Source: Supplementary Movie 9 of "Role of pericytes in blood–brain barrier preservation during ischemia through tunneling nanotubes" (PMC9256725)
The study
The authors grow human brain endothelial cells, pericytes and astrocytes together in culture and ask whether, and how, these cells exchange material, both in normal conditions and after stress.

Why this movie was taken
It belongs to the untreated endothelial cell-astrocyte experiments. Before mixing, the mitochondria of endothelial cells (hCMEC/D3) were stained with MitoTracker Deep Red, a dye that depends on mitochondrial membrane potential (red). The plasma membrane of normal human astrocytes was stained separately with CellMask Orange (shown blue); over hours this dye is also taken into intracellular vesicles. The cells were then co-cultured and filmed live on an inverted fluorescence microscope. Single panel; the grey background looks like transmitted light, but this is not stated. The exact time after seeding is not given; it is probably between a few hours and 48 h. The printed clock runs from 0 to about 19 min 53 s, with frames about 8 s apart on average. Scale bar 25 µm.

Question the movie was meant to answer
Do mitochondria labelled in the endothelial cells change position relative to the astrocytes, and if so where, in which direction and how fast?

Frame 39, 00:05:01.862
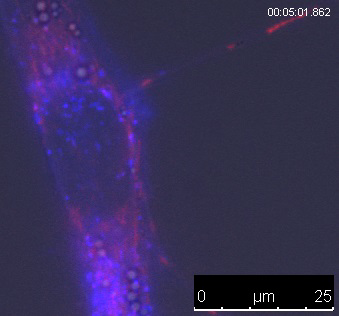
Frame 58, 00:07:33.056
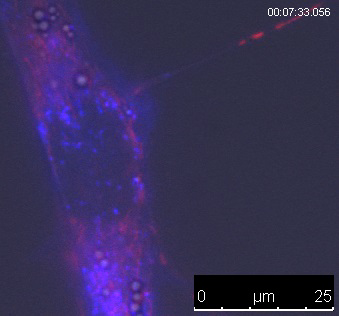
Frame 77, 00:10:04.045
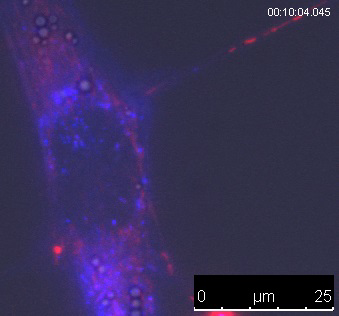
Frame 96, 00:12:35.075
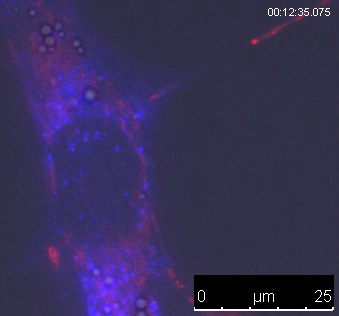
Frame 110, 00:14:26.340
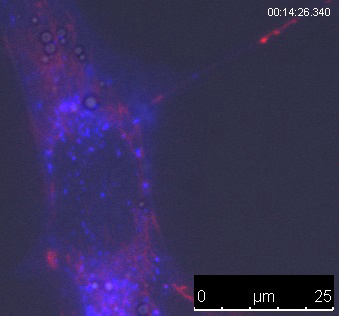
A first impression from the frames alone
Successive inward excursions of the outer mitochondria turn back at nearly the same place, roughly every 4-6 minutes. Seen: the inner front of the outer mitochondria comes closest to the astrocyte near 4:30-5:01, 10:04-10:12, 15:14 (the faint thin extension) and about 19:12, and retreats in between. On the contact sheets the first three turning points agree within about 1 µm in the field, although the leading structure differs each time (second rod, short leading rod, thin extension). The fourth turns 2-3 µm farther out. Inference: a fixed feature of the process, such as microtubule ends, a narrowing, a tether or a junction between two membranes, may stop mitochondria there, or motor activity or tension may cycle slowly. The notes place the possible gate at the shoulder; this would be a second one, well outside it. With only three to four cycles in one process, the periodicity could be chance.

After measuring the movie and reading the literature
Mitochondria wander in a thread, without fixed stop
In one thin thread leading to an astrocyte, mitochondria approach and retreat four times, but in the image they turn back farther out each time and no more evenly than random back-and-forth paths, so this movie gives no good sign of a fixed barrier or a clock.

What cannot be tested here comes first: no cytoskeleton or membrane junction was imaged, there is one process with four approaches, and no matched second movie. Any cause is inferred.

The reader saw mitochondria approach an astrocyte, turn back at nearly one spot and repeat every 4-6 minutes. The approaches are real, 4 of 4; the common spot and the rhythm are not supported.

A straightened kymograph of 151 frames puts the closest approaches at about 4.4, 10.3, 15.1 and 19.1 min, at 14.3, 15.5, 17.2 and 19.6 µm along the process; raw frames show each. The first three span about 3 µm rather than 1, and each turn lies farther out than the last. In frame 1 the front was farther in than any later turn.

The events are less separate than they look. One small fragment, followed through frames 10-86, makes both the first and second approach. The third is a thin tubule drawn from a bright mitochondrion whose body hardly moves, resembling known dynamic tubulation (PMC7478960). One neighbouring pair moved independently, which argues against the whole process sliding.

Random paths built from the same steps give turning points as tight in every setting tried (P 0.43-0.83) and, in the field frame, intervals as even (P 0.32-0.72).

Three measurements speak against this reading. Relative to the rough shoulder landmark, at the most permissive setting, six turns are fairly evenly spaced (P 0.025-0.03); but the spacing is 1.9-2.9 min, stricter settings lose it, and about 20 tests were run. Turns two and three agree within 0.5 µm in that frame. And a simulated wall is detected only 41% of the time. A sharp static barrier is disfavoured; a soft or moving one is not excluded. A stretch at x 206-218 px stayed nearly free of organelles after frame 4, which may be chance.

Of four other movies, none showed a repeated turning site, but none is matched and they were judged by eye.

Fig. 2 A4 appears to show this cell at three times as an example of nanotube transfer, without turning points; Fig. 1 is the pericyte counterpart. I found no report of reversals in the passages read. Stop-start two-way mitochondrial motion in nanotubes is already published (PMC11011538). I conclude ordinary bidirectional transport, about 80%; this movie adds one more example.

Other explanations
1. Fixed stop in the field (narrowing, tether, junction), about 0.04. For: apart from frames 1 and 4, no red signal entered x 206-218 px; turns 1 and 2 are 1.1 µm apart. Against: those two are one fragment, the front started inward of the site, 4 of 4 turns move outward.

2. Stop moving with the process or cell, about 0.08. For: the cell body shifts some 64 px; turns 2 and 3 agree within 0.5 µm in the shoulder frame. Against: turns 1 and 4 do not (11.3 and 15.1 µm); shoulder-frame clustering P 0.43-0.83. The shoulder landmark is rough.

3. Slow clock of motors or tension, about 0.04. For: shoulder frame at prominence 0.5 µm, CV 0.18, P 0.025-0.03. Against: spacing there is 1.9-2.9 min, not 4-6; gone at higher prominence and in the field frame; autocorrelation 0.11-0.20. The shoulder's own movement enters that trace.

4. Artefact of drift, focus or threshold, about 0.03. Against: frame-by-frame straightening, four thresholds and raw frames agree.

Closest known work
NEAREST, opened by keyword: PMC11011538, B-lymphoma nanotubes. Same: uni- and bidirectional, saltatory mitochondrial movement with frequent stops, 28 ± 11 nm/s against a 43 nm/s run here. Different: cell type; motors tested there. Left as new: only one more example, in an endothelial cell-astrocyte process; no new behaviour.

PMC7478960 (opened by keyword): thin mitochondrial tubules rapidly extended and retracted, as in frames 111-119. Different: KIF5B shown there, other cells.

PMC6579510 (opened by keyword; abstract): axonal mitochondria move, pause and mostly persist in direction. Different: neurons in vivo.

Not opened, abstracts only: PMC10662051 (reversals from opposing motors without regulators); PMC7873188 (vesicles pause at microtubule ends, the nearest support for the reader's idea); PMC10998583 (thin mitochondrial tail that detaches; here it retracts).

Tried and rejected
- Same turning place: field and shoulder frames, three prominences, null with and without drift; never tighter than random. At prominence 1.5 the field frame has only 2 turns, too few to test.
- Periodicity: rejected in the field frame; one shoulder-frame setting gave P 0.025-0.03 at 1.9-2.9 min spacing, not carried over to other settings.
- Bulk sliding: one pair of mitochondria, r -0.15, does not support it.
- First shoulder landmark unstable and dropped; the smoother one is still rough.
- Threshold effects: four thresholds.
- Power check: wall detected 41% of the time.
- Not possible here: microtubule, actin or membrane imaging; material frame; matched repeat movie.
- A failed software option was rerun.

